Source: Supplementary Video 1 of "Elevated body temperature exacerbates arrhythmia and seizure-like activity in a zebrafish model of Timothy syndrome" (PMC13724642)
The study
The authors made a zebrafish knock-in line carrying a cacna1c G419R mutation, homologous to the human Timothy syndrome 2 mutation in the L-type calcium channel CaV1.2, and examined its effects on heart, brain and behaviour.

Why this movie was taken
It gives example recordings from the comparison of brain activity between genotypes. Two larvae (6 days post-fertilisation in the matching figure) are shown: wild-type at top (label WLT) and homozygous mutant at bottom (label MUT). Both carry the pan-neuronal, nuclear-targeted calcium sensor elavl3:H2B-GCaMP6s, whose fluorescence rises with calcium and is used as a readout of neural activity. Larvae were embedded in agarose and imaged by epifluorescence at 0.5 Hz (one frame every 2 s) for 5 min; the file has 150 frames. Intensity is shown in false colour, apparently from dark blue (low) through purple and red to orange/yellow (high); no colour scale, clock or scale bar is shown. No drug or heat treatment is mentioned for this movie.

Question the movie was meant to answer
How does the brain GCaMP signal behave over time in each larva, where does it change, and does it differ between the two genotypes?

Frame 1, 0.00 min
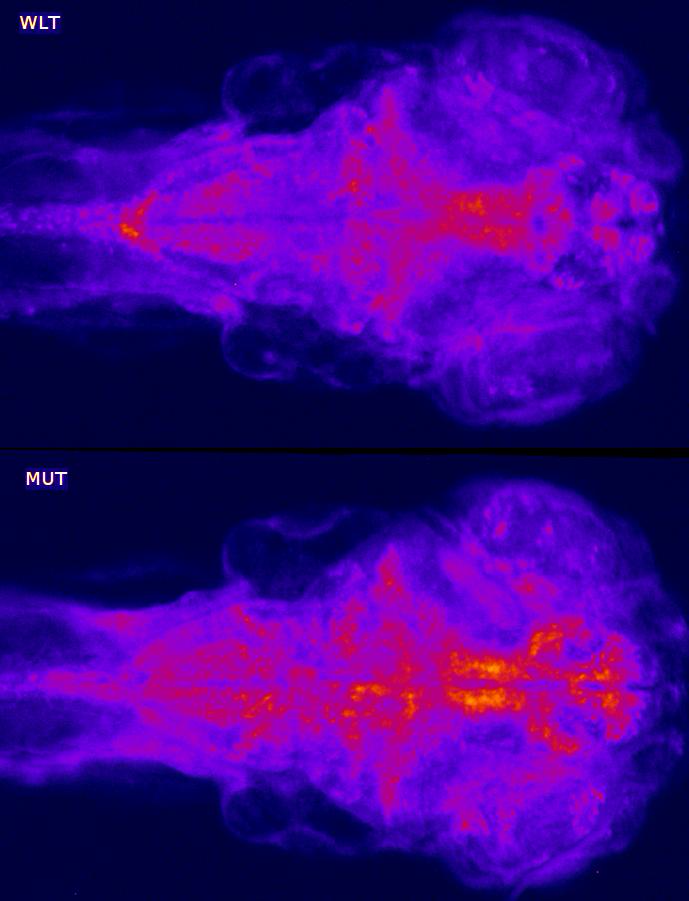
The neurons of two living 6-day-old larvae are reporting their calcium through H2B-GCaMP6s, a sensor held in the nucleus. When neurons fire, voltage-gated channels, including CaV1.2, admit calcium, and some of that rise reaches the nucleus. Because nuclear calcium and this sensor decay over seconds, the signal tracks bursts and sustained activity rather than single spikes. In other systems, Timothy-type mutations slow CaV1.2 inactivation and prolong calcium entry. The recording asks whether G419R changes spontaneous brain activity, which might also shift indirectly through altered circuits.

In both larvae the spinal cord leads into the hindbrain between the ear vesicles, then the cerebellar region, midbrain and forebrain between the eyes. The wild-type has moderate signal, strongest at the hindbrain–spinal junction and along the midline between the eyes, probably dorsal diencephalon or medial midbrain. The mutant is brighter in paired midline groups there, in curved forebrain bands, and in patches near the cerebellum and anterior hindbrain that are stronger on one side of the midline.

This is consistent with higher neuronal calcium in the mutant, but one frame cannot separate ongoing activity from resting calcium, sensor expression or a different focal depth. Signal that rises and falls locally over time would be better evidence of activity.

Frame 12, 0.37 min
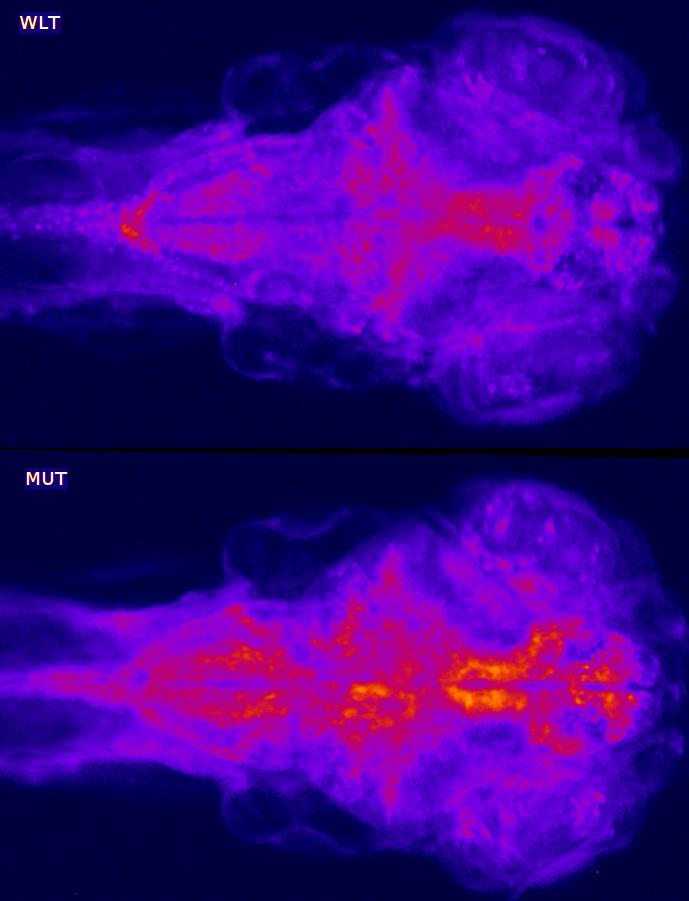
The mutant's brain has just produced a coordinated burst, and its forebrain stirred first. For about the first 15 s H2B-GCaMP6s held steady or sagged, with the forebrain fading most. Then the rostral forebrain began to regain signal by about 0.30 min, with both forebrain bands following by 0.34 min. Only after that, within about 2 s, did signal jump together in both halves of the hindbrain, the spinal cord, the caudal end of the midline groups and the one-sided patch near the cerebellum. The forebrain is now back near its starting level. Activity may have spread caudally from the forebrain, or both regions may answer a source outside this focal plane.

A rise this fast, in specific cell groups with the head outline unmoved, is hard to explain by sensor expression or focus, so part of the mutant's brightness is real activity. One eye shifts as the hindbrain and cord light up, so the volley probably includes a motor command, perhaps an attempted swim that the agarose prevents. Slower-inactivating CaV1.2 might enlarge such a burst, but larvae also burst spontaneously.

The wild-type shows no comparable event: its midline and forebrain signals dim slightly, from falling calcium or bleaching.

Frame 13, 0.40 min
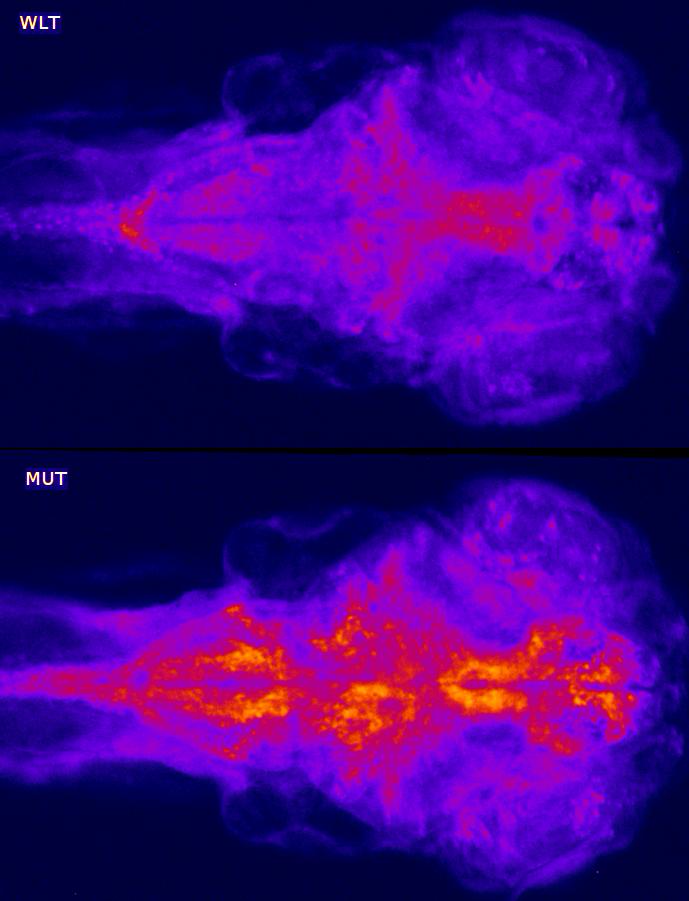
The mutant's burst is still building, so the previous frame caught its rising phase rather than its end. In 2 s, H2B-GCaMP6s climbs further in both halves of the hindbrain, to roughly 50% above its pre-burst level, and in the spinal cord, while lateral clusters near the ears join in. Near the cerebellum, the active patch spreads into a larger group, and its weaker counterpart across the midline also brightens, so the circuit is recruited on both sides but still unequally. The paired midline groups now join in a bright arch at their caudal end, and the forebrain gains signal too.

The lateral midbrain changes much less, which points to selective recruitment of connected populations rather than a global change in illumination. Continued firing probably keeps calcium entering, although delayed calcium spread into nuclei and slow sensor kinetics could also prolong the rise. The second eye now shifts as well, so eye-muscle motor neurons are probably among the cells driven. The forebrain rose first, but at 2 s per frame the order among hindbrain, cord and midline groups cannot be resolved.

The wild-type brain stays essentially unchanged, so the burst is confined to the mutant.

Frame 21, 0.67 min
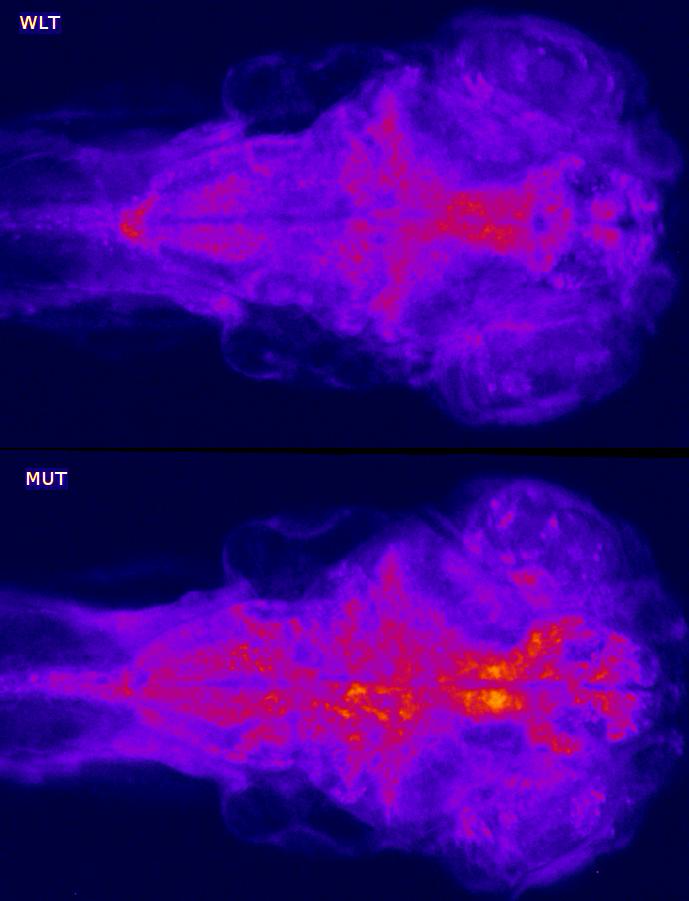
The mutant's burst has ended, and its neurons are clearing the calcium they took in. H2B-GCaMP6s stays near its peak for about 2 s, then falls quickly over the next 6 to 8 s and more slowly after that. Firing has probably stopped in most recruited cells, letting pumps and exchangers remove calcium from the cytoplasm while the nuclei drain behind it. Because this sensor itself decays over seconds, the fall does not show whether CaV1.2 stayed open unusually long.

Recovery is uneven. Both hindbrain halves, the lateral clusters near the ears, the weaker cerebellar-side group and the caudal arch of the midline groups lose most of their gain. The one-sided cerebellar patch, the midline cores and one forebrain band stay bright, much as before the burst. These cells may fire persistently, or have higher resting calcium or sensor levels.

The wild-type again shows no burst, only slight dimming.

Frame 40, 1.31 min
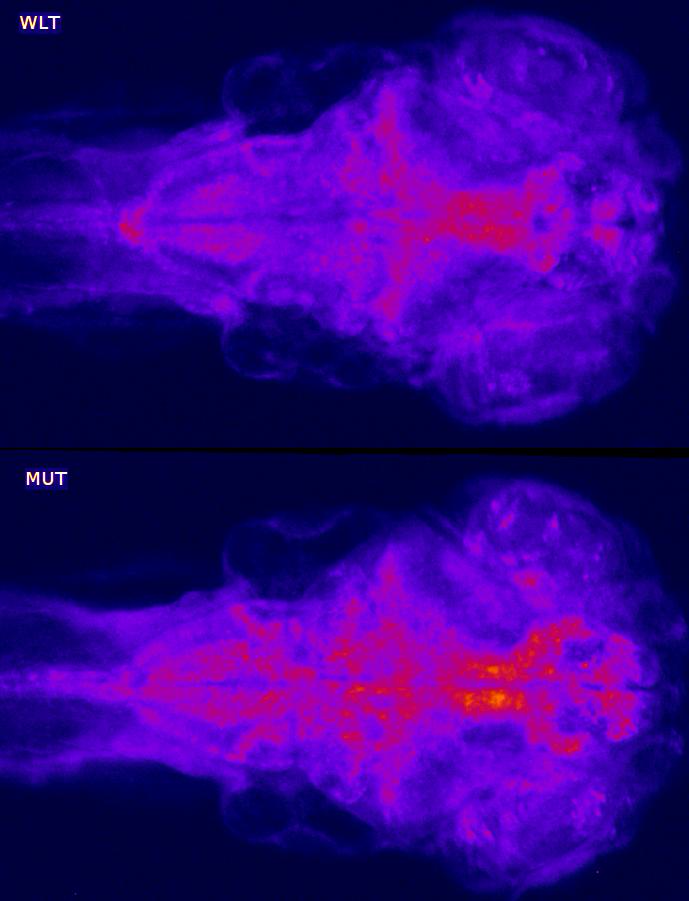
Both larvae produce a coordinated event in this interval, the mutant's stronger and the wild-type's its first. In the wild-type, H2B-GCaMP6s rises over about 4 s to a peak at 0.91 min in the spinal cord, both halves of the hindbrain, the cerebellar-side cells and the midline groups, and most of the gain is lost within 8 to 10 s. The gain is about 5% in the hindbrain, 7% in the midline groups, 12% in the cerebellar-side cells on the stronger side and 15% in the cord, with almost none in the forebrain. So the wild-type can also recruit much of its brain, and the eyes, which stay dark and still, rule out an illumination change.

The mutant's first burst keeps draining, interrupted by a small hindbrain rise at 0.74 min, until about 0.94 min. By 1.01 min a second burst has lifted both hindbrain halves (about 20%), the cord, the cerebellar-side groups, the caudal arch of the midline groups and the forebrain. Most of that gain is lost within about 6 s. Largely the same populations fire roughly 35 s after the first burst, suggesting a connected network that becomes excitable again, and one eye shifts again.

The mutant's one-sided cerebellar patch now fades to near its surroundings, so its earlier brightness was mainly raised calcium, not high sensor expression as I had allowed. The midline cores stay brightest. One larva per genotype cannot tie the larger bursts to CaV1.2.

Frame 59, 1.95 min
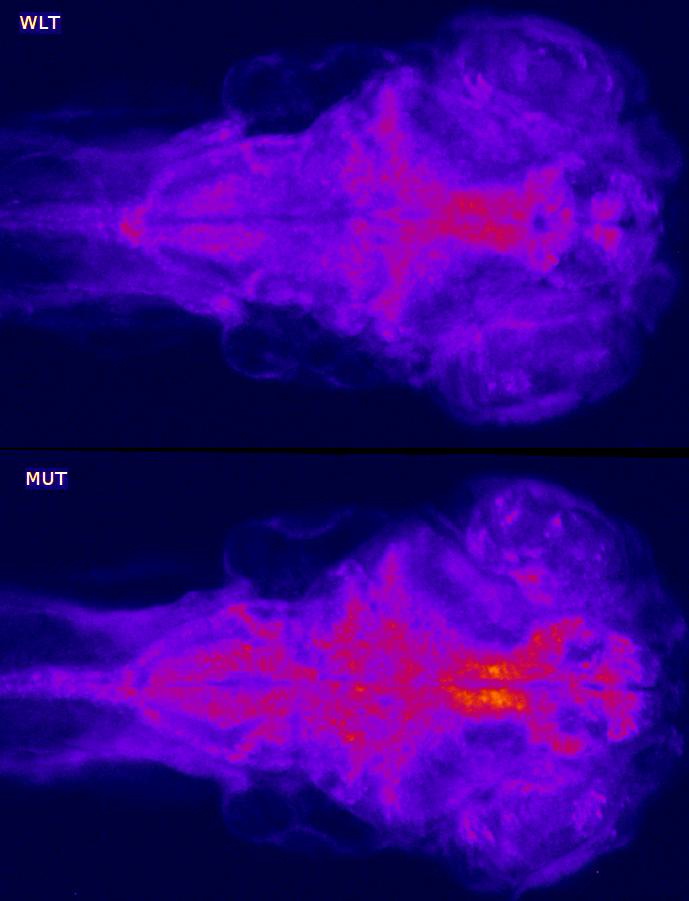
The mutant's brain passes through a third active period made of two volleys, then starts another small one. By 1.41 min, within about 6 s, H2B-GCaMP6s has climbed in the forebrain, the midline groups, their caudal arch and the cerebellar-side groups, with a similar but slightly smaller gain in the hindbrain. The forebrain then stays raised until about 1.68 min. At 1.64 min a second volley lifts both halves of the hindbrain and the spinal cord by roughly 10%, with the cerebellar-side groups reaching their highest level of the period, while the forebrain adds little. One eye makes its largest shift at that moment, so this volley probably carries a motor command.

Signal then drains from all these regions, until at 1.95 min the hindbrain, cord and midline groups rise together by about 3 to 8% and an eye moves again. The forebrain bands do not join. The roughly 16 s forebrain plateau probably reflects repeated firing, with slow nuclear calcium clearance and sensor decay helping to hold it up. The network therefore recruits overlapping populations in varying proportions, first with the forebrain and then without it, and at uneven intervals of about 14 to 25 s.

The wild-type shows only small cerebellar-side rises, near 1.71 and 1.85 min, so its neurons are firing in smaller groups than they did at 0.91 min.

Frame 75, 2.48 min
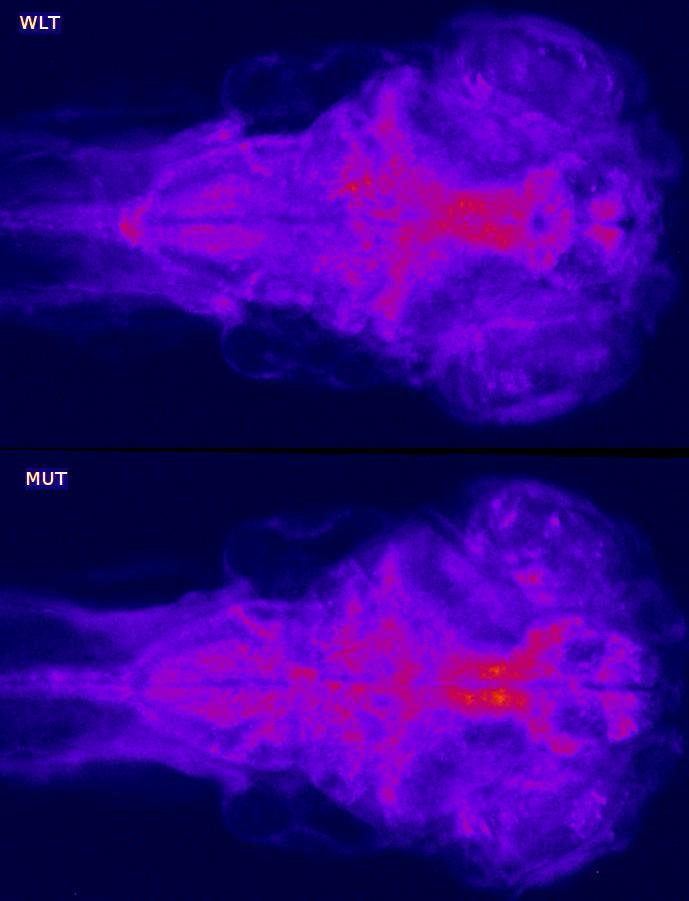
The wild-type brain shows another coordinated event, this one weighted to one side, while the mutant goes through a quiet stretch. From 2.42 to 2.48 min, wild-type H2B-GCaMP6s rises most in cells near the cerebellum and anterior hindbrain on one side of the midline (about 11%), and about half as much on the other side. The hindbrain on the stronger side, the spinal cord and the midline groups gain about 5 to 9%, while the forebrain gains little. A lopsided volley that also reaches the cord is what a turning command might look like, though no movement is seen. At 0.91 min the opposite cerebellar side was the stronger, so the leading side is not fixed. A smaller rise at 2.08 min, on that earlier side, stayed near the cerebellum and midline.

In the mutant, the cerebellar-side groups and hindbrain drain gradually for about 30 s, and the midline cores dim slightly but stay brightest. That is slow for sensor decay alone; dwindling firing, slow calcium clearance or bleaching could contribute. One small cerebellar-side cluster brightens around 2.21 min and fades by 2.32 min, so local firing probably continues without igniting a brain-wide burst.

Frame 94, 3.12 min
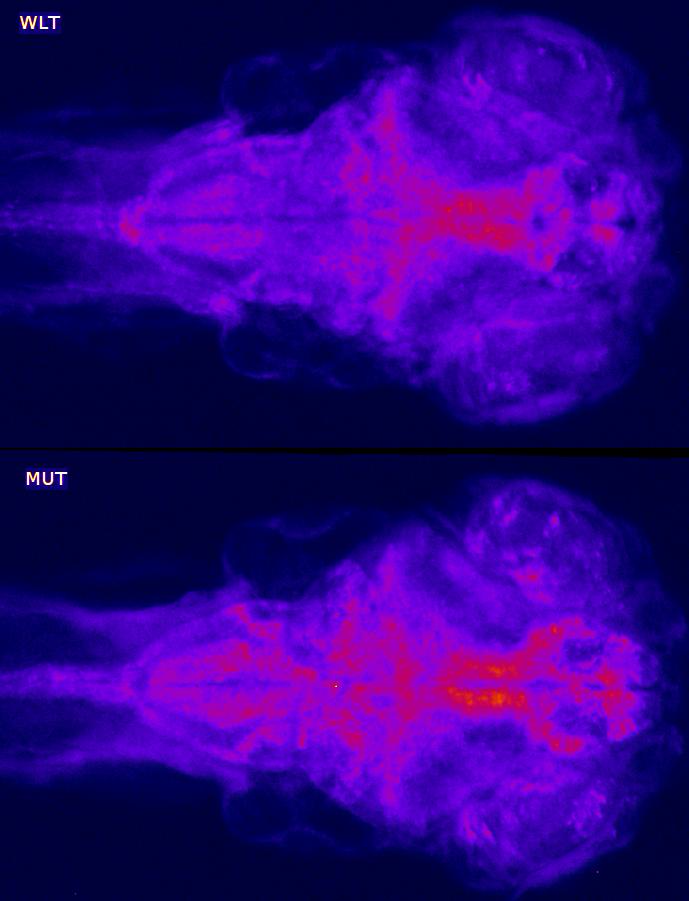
The mutant's brain ends its quiet stretch with a fourth active period of two volleys. By 2.58 min, within about 6 s, H2B-GCaMP6s rises in both halves of the hindbrain, the spinal cord, the lateral clusters near the ears, the midline groups and the cerebellar-side groups. The forebrain bands lag, gaining most by 2.68 to 2.75 min, with one small focus becoming especially bright. In earlier bursts the forebrain rose first or with the rest, so no single region always leads. The gap of over 35 s since the last volley also supports irregular timing.

The forebrain loses most of its gain by about 2.9 min. Then at 3.05 to 3.09 min a second volley lifts the hindbrain and cord by roughly 8 to 13%, with smaller gains in the midline and cerebellar-side groups and a renewed rise in the rostral forebrain. An eye shifts with each volley, so these are probably motor-linked. The forebrain's raised level at 3.12 min is thus better explained by renewed firing than by one very long calcium signal, and gives no evidence of prolonged CaV1.2 opening.

In the wild-type, the cells near the cerebellum lose most of their gain by 2.58 min, and a smaller rise at 2.95 min involves the same side and part of the midline.

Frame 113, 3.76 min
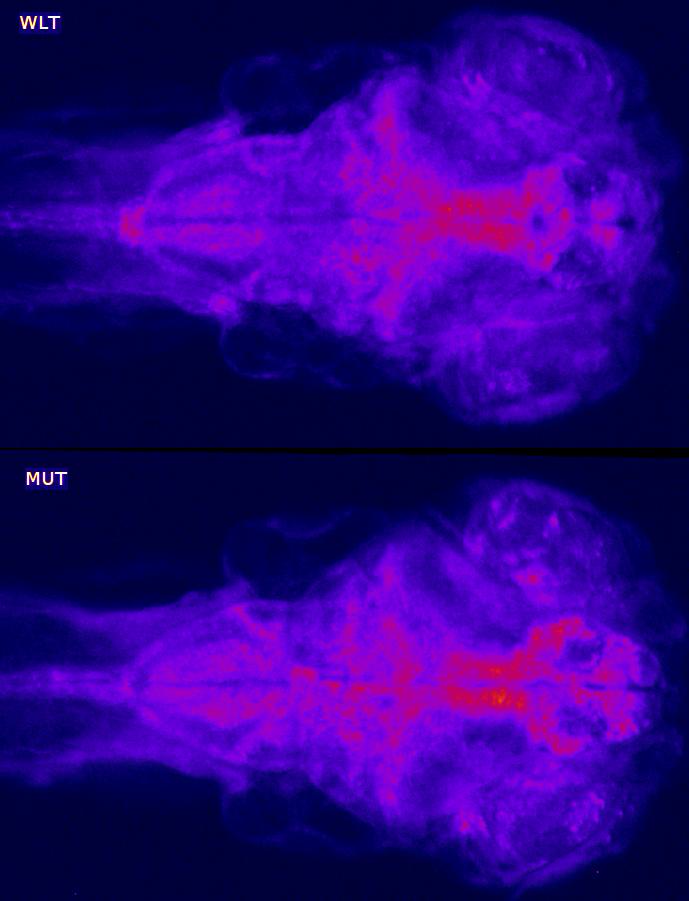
The mutant's brain is in another quiet stretch outside the forebrain, while the wild-type shows local activity that shifts between sides. In the mutant, H2B-GCaMP6s drains over about 40 s from both halves of the hindbrain, the lateral clusters near the ears and the cerebellar-side groups, with no new brain-wide burst. The midline cores dim but stay brightest. The forebrain bands lose their brightest focus, then brighten on their own at about 3.59 min and again, by roughly 6%, at 3.76 min. The forebrain can therefore fire without the hindbrain, rather than just clearing calcium more slowly.

In the wild-type, cells near the cerebellum and anterior hindbrain brighten on one side of the midline at about 3.17 min and more strongly, by about 11%, at 3.42 min, when the spinal cord, the midline groups and, weakly, the other side also gain. That side then fades, and at 3.69 min the opposite side rises by about 5% without it. In other larval zebrafish, paired anterior hindbrain populations alternate with a period of about 20 s and bias gaze and swim direction (PMC5608914; PMC4841782); this could be similar, but one switch is weak evidence.

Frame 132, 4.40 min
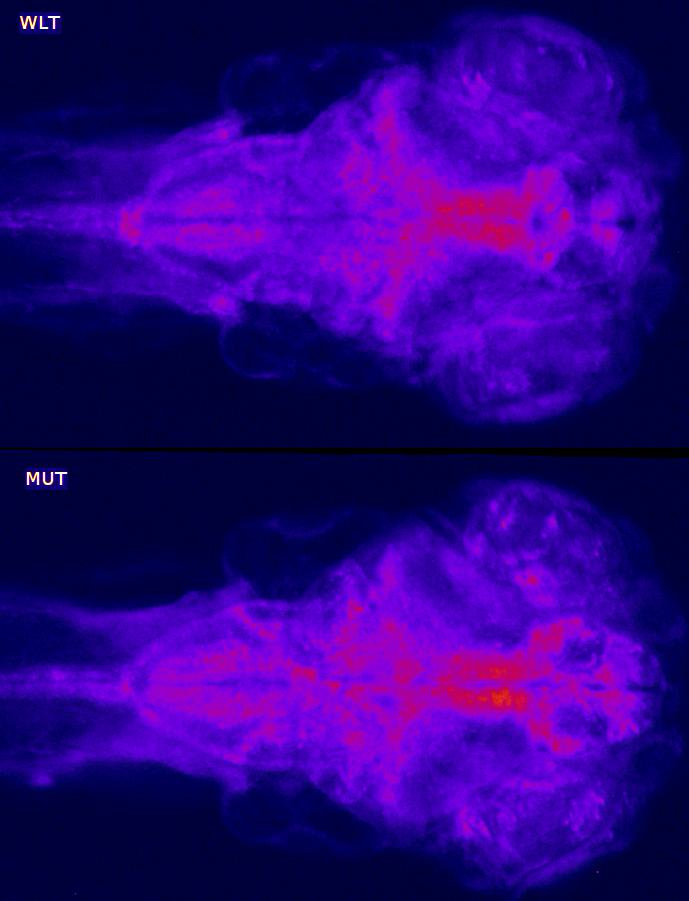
The mutant's brain starts a fifth active period, modest in the hindbrain but clear in the forebrain. After the small gain at 3.76 min its forebrain bands lose H2B-GCaMP6s signal until about 4.2 min, while the midline cores brighten briefly on their own near 4.06 min. At 4.26 min both halves of the hindbrain, the spinal cord, the midline groups, the cerebellar-side cells and the forebrain bands rise together, and both eyes shift. The hindbrain gains only about 7% and soon levels off, whereas the midline groups, the forebrain (about 10 to 16%) and the cerebellar-side cells on one side keep climbing until 4.33 to 4.36 min. Part of the rise remains at 4.40 min. The network has again been recruited from forebrain to cord, but the hindbrain's share is far smaller than in the first burst, so the balance between regions changes from one event to the next.

In the wild-type, the side that rose at 3.69 min brightens slightly again near 3.86 min. At 4.06 min both hindbrain halves, the cord and both cerebellar-side groups then rise together by about 3 to 7% and fade within seconds. A shared event like this shows that the two sides are not simply alternating. By 4.30 min neither side stands out.

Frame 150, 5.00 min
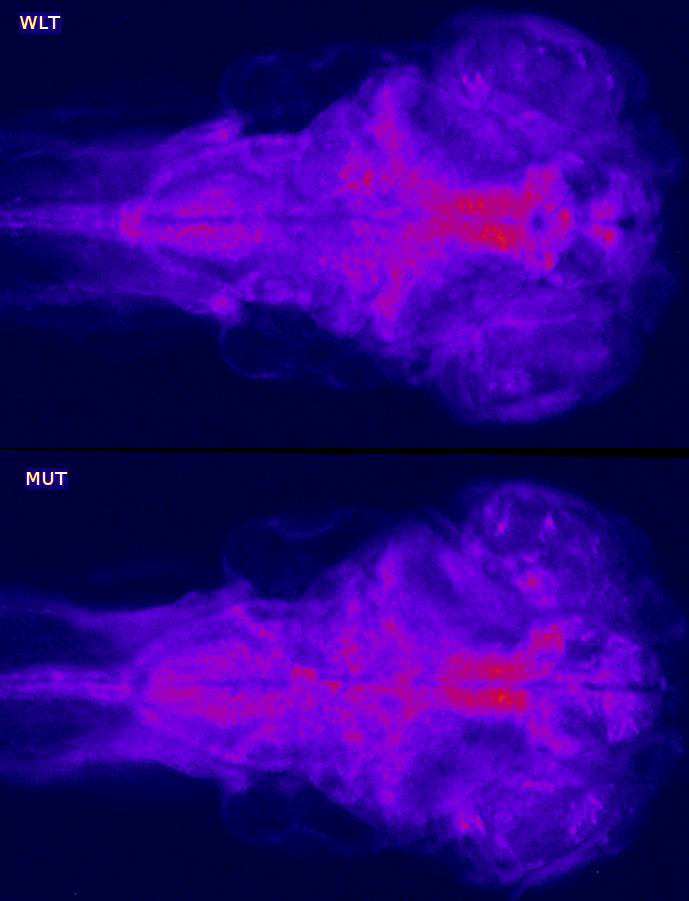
The mutant's fifth active period dies away without a further brain-wide burst, while the wild-type ends with a modest shared rise. Mutant H2B-GCaMP6s falls in the midline groups and cerebellar-side cells, and the forebrain bands follow after a brief gain at about 4.50 min. Most regions level off after about 4.70 min. One forebrain band then slowly regains signal while its partner stays low, and one half of the hindbrain edges up too, so some neurons on each side of this network are probably firing at a low rate without setting off a volley.

In the wild-type, little happens until 4.87 to 4.90 min, when cells near the cerebellum, more on one side, rise with both hindbrain halves, the spinal cord, the midline groups and the rostral forebrain, each by only about 2 to 8%. A slight midline and hindbrain gain follows in the last frame. As at 4.06 min, this involves both sides and weakens the case for regular left–right alternation.

Over five minutes, the mutant repeatedly recruits much of its brain at irregular intervals, and usually moves its eyes as it does so. The wild-type also has shared events, the clearest at 0.91 min, but they are several-fold weaker than the mutant's first burst, and most others are small and lopsided. That fits greater excitability or synchrony with G419R, but this pair cannot establish it or show that prolonged CaV1.2 current is the cause.

